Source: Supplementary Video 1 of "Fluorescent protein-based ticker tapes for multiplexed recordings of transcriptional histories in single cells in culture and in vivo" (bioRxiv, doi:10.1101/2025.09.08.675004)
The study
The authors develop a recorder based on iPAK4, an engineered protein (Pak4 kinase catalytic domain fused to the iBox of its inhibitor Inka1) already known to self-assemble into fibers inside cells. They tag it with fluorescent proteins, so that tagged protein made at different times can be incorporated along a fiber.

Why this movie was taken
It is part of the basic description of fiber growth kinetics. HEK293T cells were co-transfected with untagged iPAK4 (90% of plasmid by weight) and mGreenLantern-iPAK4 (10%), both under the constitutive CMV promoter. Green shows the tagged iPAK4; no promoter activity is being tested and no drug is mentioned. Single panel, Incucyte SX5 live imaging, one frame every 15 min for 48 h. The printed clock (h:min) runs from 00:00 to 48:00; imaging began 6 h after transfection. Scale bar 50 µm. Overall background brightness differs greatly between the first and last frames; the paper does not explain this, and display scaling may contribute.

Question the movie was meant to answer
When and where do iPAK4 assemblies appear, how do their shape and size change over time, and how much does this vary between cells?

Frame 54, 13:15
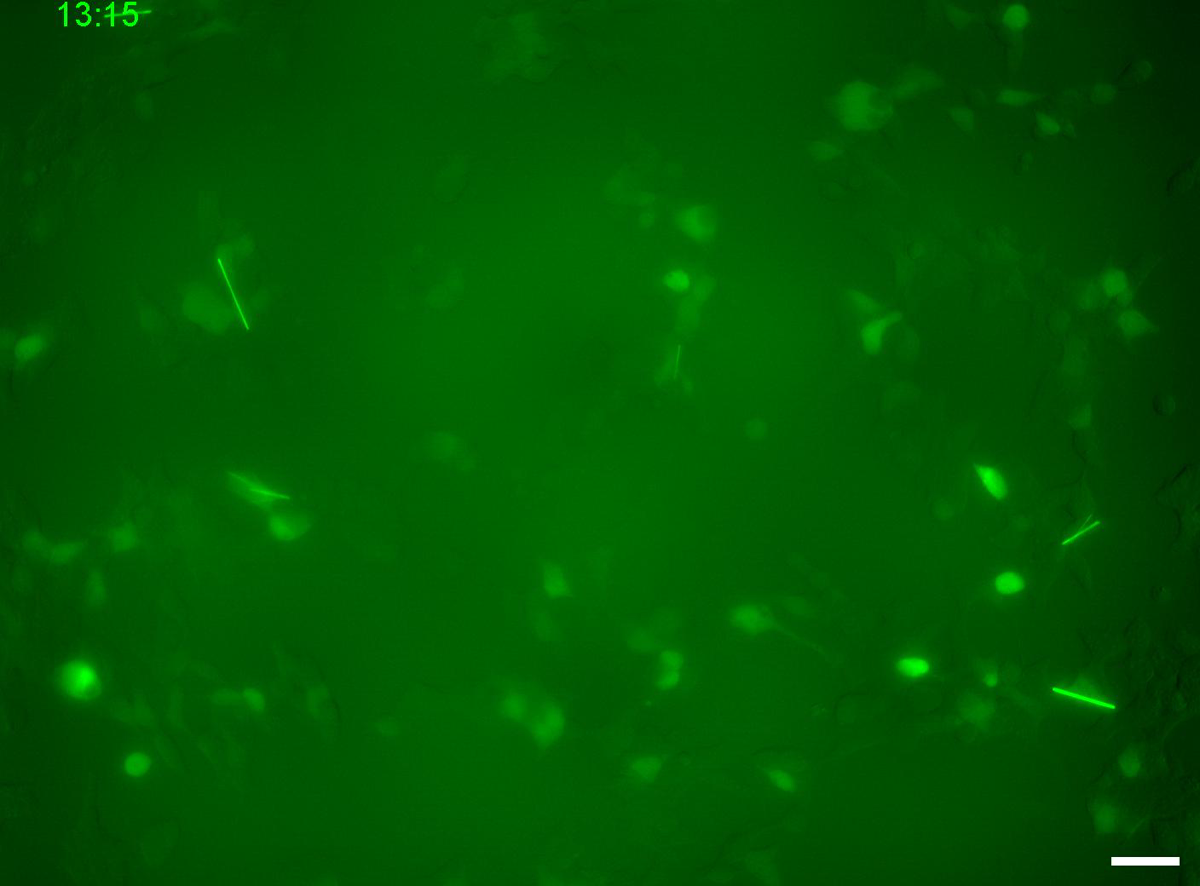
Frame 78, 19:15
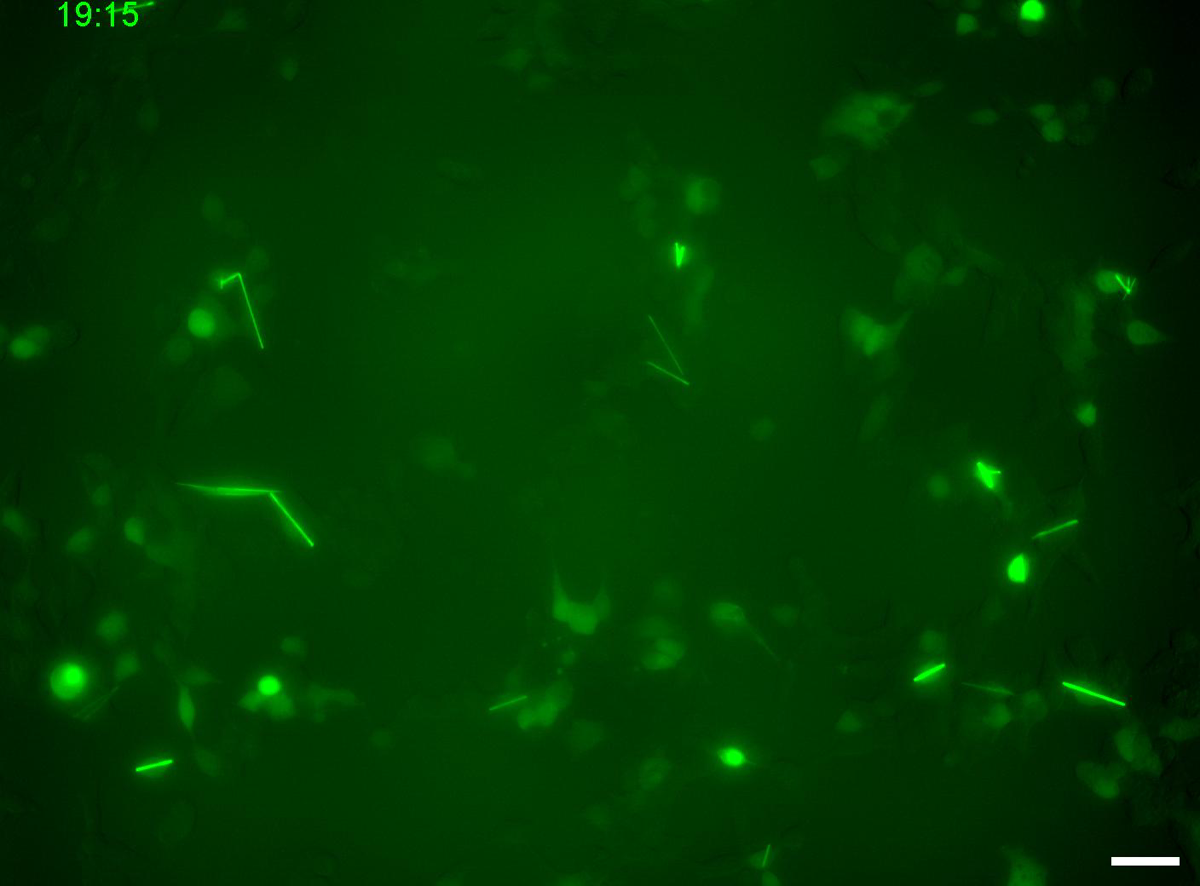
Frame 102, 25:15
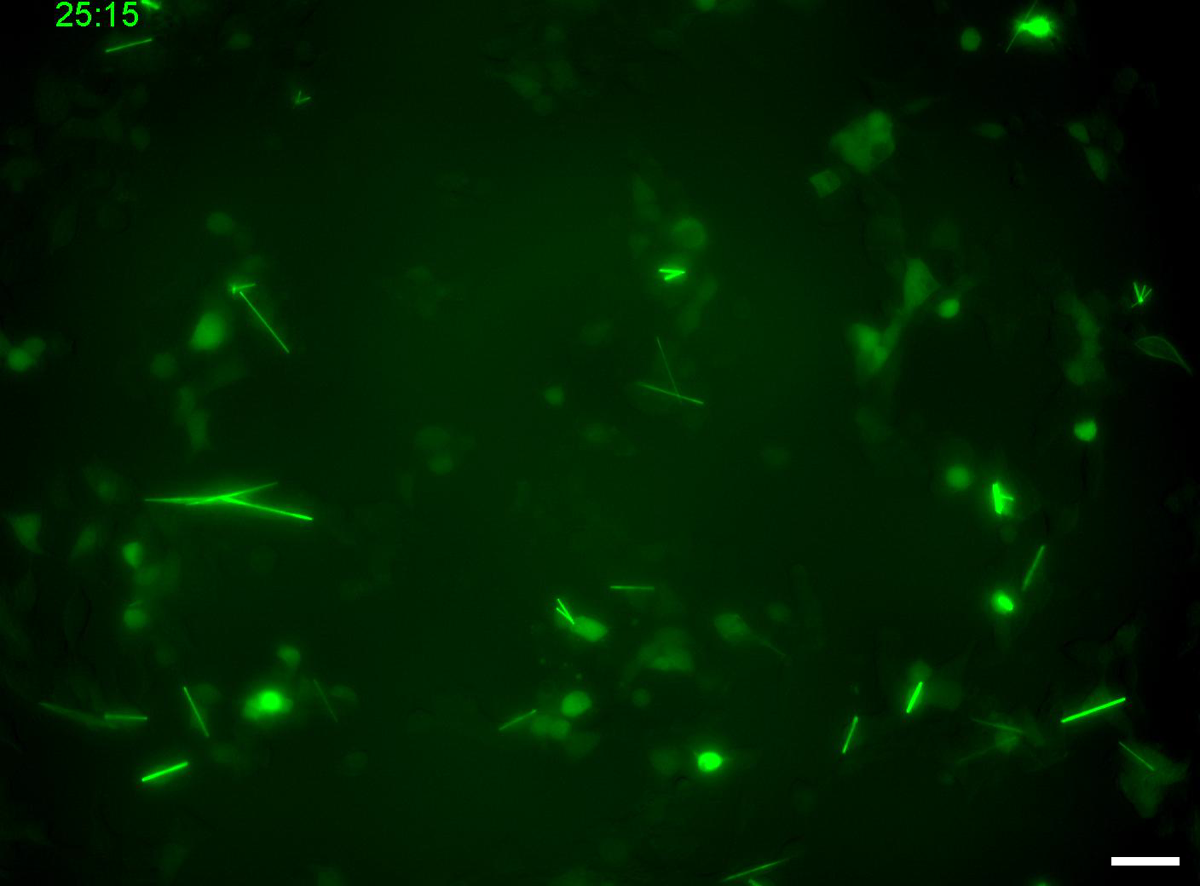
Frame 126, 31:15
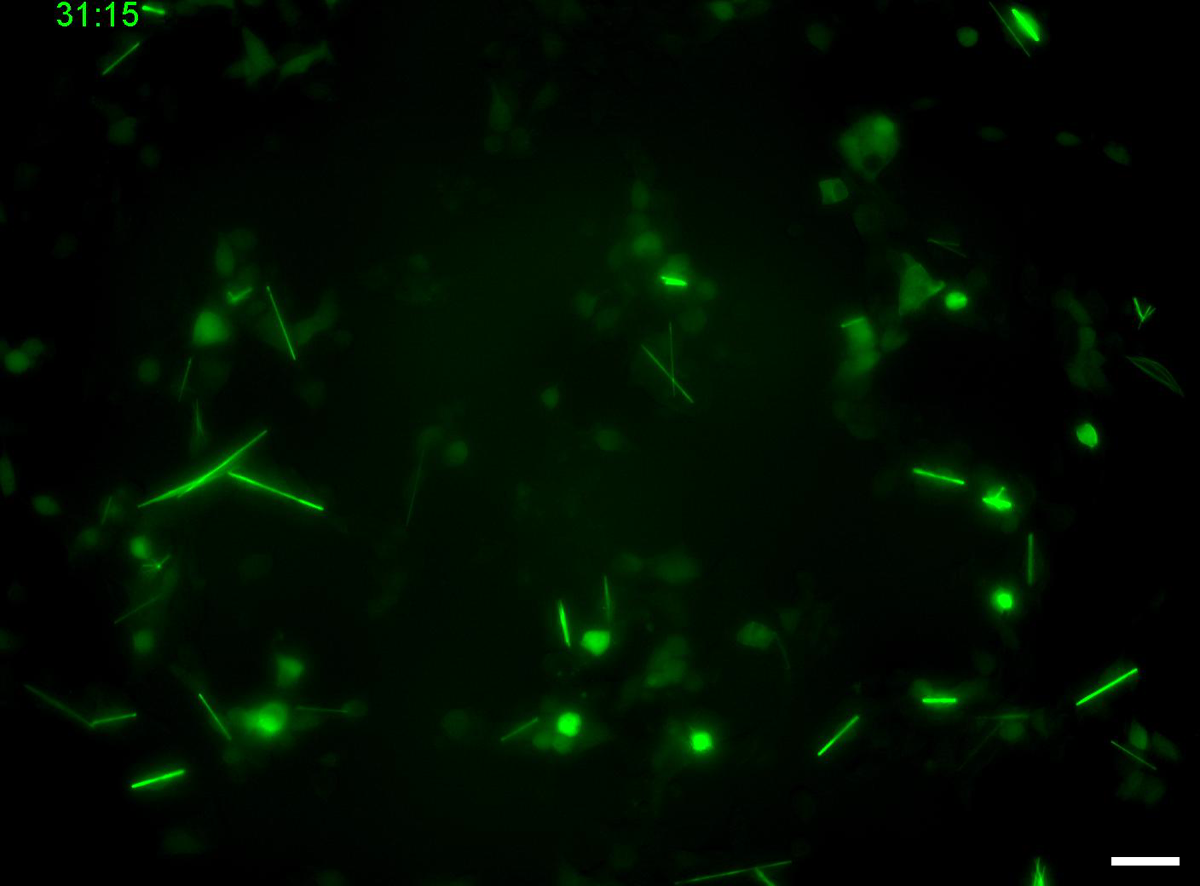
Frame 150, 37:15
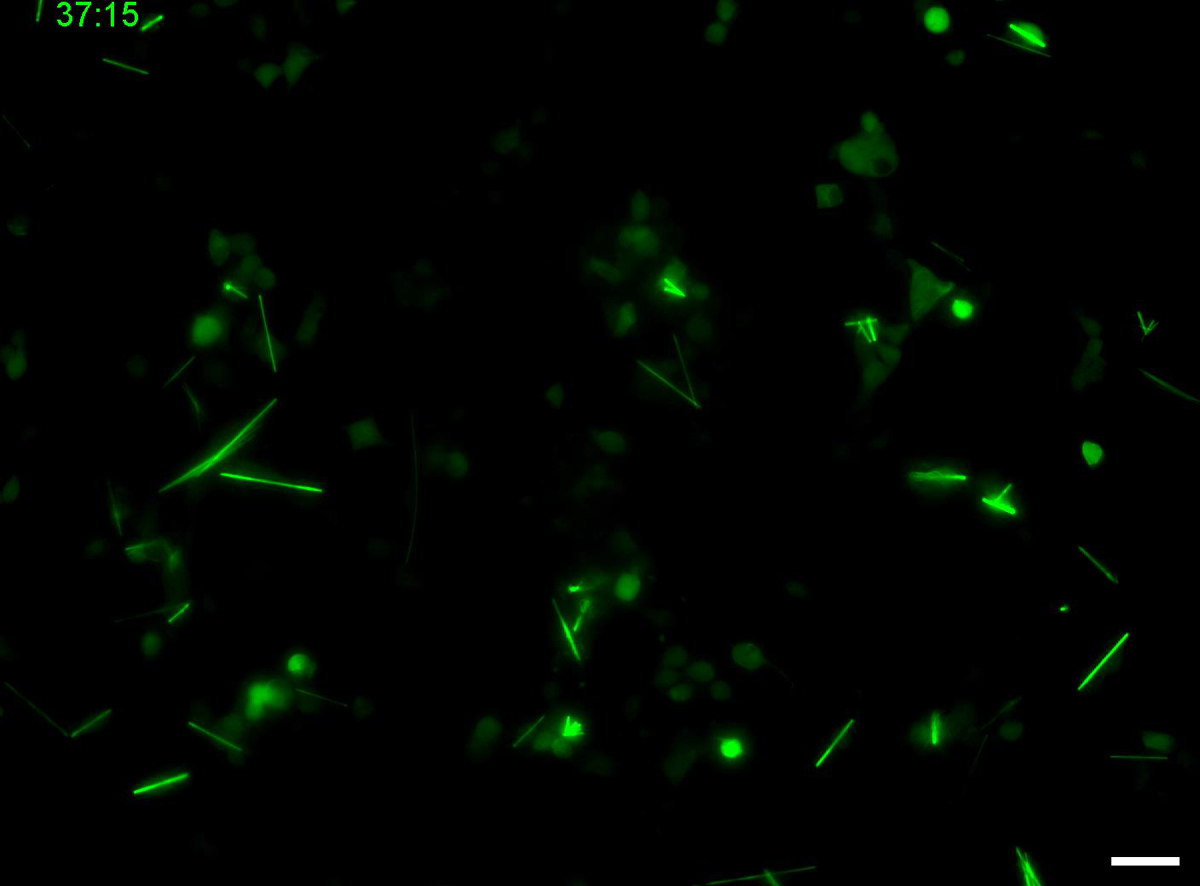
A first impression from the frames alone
Much of a fiber's length can be laid down in one burst that empties a stored pool. Rods of tens of micrometres appear within 15-60 min, from the early lower-right cell to the rod that emerges between 43:00 and 43:15, and then lengthen slowly or stop while the diffuse signal fades. Fast and slow phases are visible; pool depletion is inferred. The consequence for recording is notable: the first long segment would contain protein made over the preceding hours, mixed together, so distance along it would not map onto transcription time. The record would be usable only after the burst.

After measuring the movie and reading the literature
Protein fibers first grow from a stored pool
In six of six cells examined, a rod tens of micrometres long appeared within about an hour, and in the one cell clean enough to measure it was built mostly from protein already present; whether this scrambles the early part of the recording was not tested.

The decisive tests could not be run. This is one movie, one colour, 8-bit with a drifting black level, and no label was pulsed before nucleation. What follows is what can be seen, and how far it reaches.

iPAK4 fibers do not grow at a steady pace from birth. In six of six cells examined, a diffusely glowing cell acquires a long rod within one to three 15-minute frames. The lower-right rod is 40 µm after half an hour, 45 at one hour and 53-55 finally; the left-centre rod is 42 µm at one hour and 48-50 finally. In the four events with a usable final length, the first hour supplied about 70% to over 80%. These were chosen events; the authors' own curves include many fibers that add more length later.

Where does the material come from? Diffuse signal falls around onset in five of six cells, only partly in the lower-right one. The sixth, C, shows no drop. Only the left-centre cell is isolated and unsaturated enough for a budget. There diffuse signal falls from 26.6k to 14.6k in 45 minutes as rod signal rises from 4.9k to 14.0k, while the total changes by 8% over two hours. Before the burst the cell gained only about 1k per hour. Most of that one rod was therefore probably built from protein already made.

Two results soften this. Dim rod-free neighbours lost 25-31% of their signal over the same frames because the display darkens, against 66% for this cell's diffuse signal. And its total later drops by 27%. 'Empties' is too strong: the lower-right cell keeps about 70% of its diffuse peak.

The burst is already reported: the text describes rapid growth in the first hour, and Fig. S11 plots it. The nearest paper I opened saw PAK4-Inka1 crystals form over several minutes. The original iPAK4 recorder paper could not be opened. I found no pool budget in the passages searched, but drawing down a supersaturated pool is ordinary crystal growth (established knowledge). What remains new is one cell's approximate budget.

The recording consequence, a core mixing earlier protein, is untested. Bands from stimuli given during growth lie outside a weakly labelled centre, which fits but does not prove it. Related recorders calibrate with cumulative signal or timestamps.

A weaker hint is that the left-centre rod brightened by 50% per length after most length was present. Tilt, focus and a partial later reversal leave it open. A two-colour pulse before nucleation, imaged in cross-section, would decide both questions.

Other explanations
1. Rod already present, rotates or comes into focus: about 0.06. Against: elongation over successive frames with soma dimming in B, E, E2, F. For: rods tilt and rotate, so lengths are projected; C shows no diffuse drop.
2. Display scaling or bleaching causes the diffuse fade: about 0.1 as full explanation, certain as a contributor. For: black level climbs to clipping; dim rod-free cells lost 25-31% of integral over the same frames as B. Against: B's diffuse integral lost 66%, and its peak 33 units against at most 8 in controls. Because compact fiber pixels lose less to a rising black level than diffuse pixels, B's conservation is approximate.
3. Burst fed by a surge of new synthesis: about 0.05. Against: B's total does not rise. In the saturated cell A the total does rise, so it is not excluded there.
4. Rounding, death or export: about 0.05. Against: B's projected area held (823 to 836 px over 2 h). For: B's total does decline later (-27%).

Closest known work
Nearest opened: PMC4674680 (Baskaran 2015, passages): same PAK4cat/Inka1 in-cell crystals, observed to form over several minutes, then 4.2 µm/h, addition at both ends. Same: rapid appearance and slower elongation. What is left as new: an approximate diffuse-to-fiber signal budget in one cell.
PMC10192119 (Lin 2023, iPAK4 ticker tape): could not be opened, so it may already contain this; the source paper says it reported nearly linear growth for about 20 h.
PMC10188365 (XRI, passages): calibrates time by cumulative integrated signal, not distance.
PMC13102694 (CytoTape, passages): variability in nucleation onset and elongation limits space-to-time conversion.
PMC13102709 (GEMINI, passages): early synchronous nucleation preferred; dim core by dark ligand.
PMC10326882 (not opened, abstract): staged in-vitro protein crystallization with concentration tracking.

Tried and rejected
Automatic ridge tracking fragmented and merged tracks; no population burst share is taken from it. Totals for A and C were dominated by halo, neighbours and saturation. C's later lengths jump on merging with a neighbour, so it is used only for onset and diffuse signal, where it counts against depletion. Local controls near A drifted to other objects, so A has no valid neighbour control. Sixth control c6 (156 to 146) is a very bright compact object that drifted, not used. E's crop brightness after frame 84 is contaminated. Object tracking failed for B at frames 185-189 and for control c2 from frame 179.

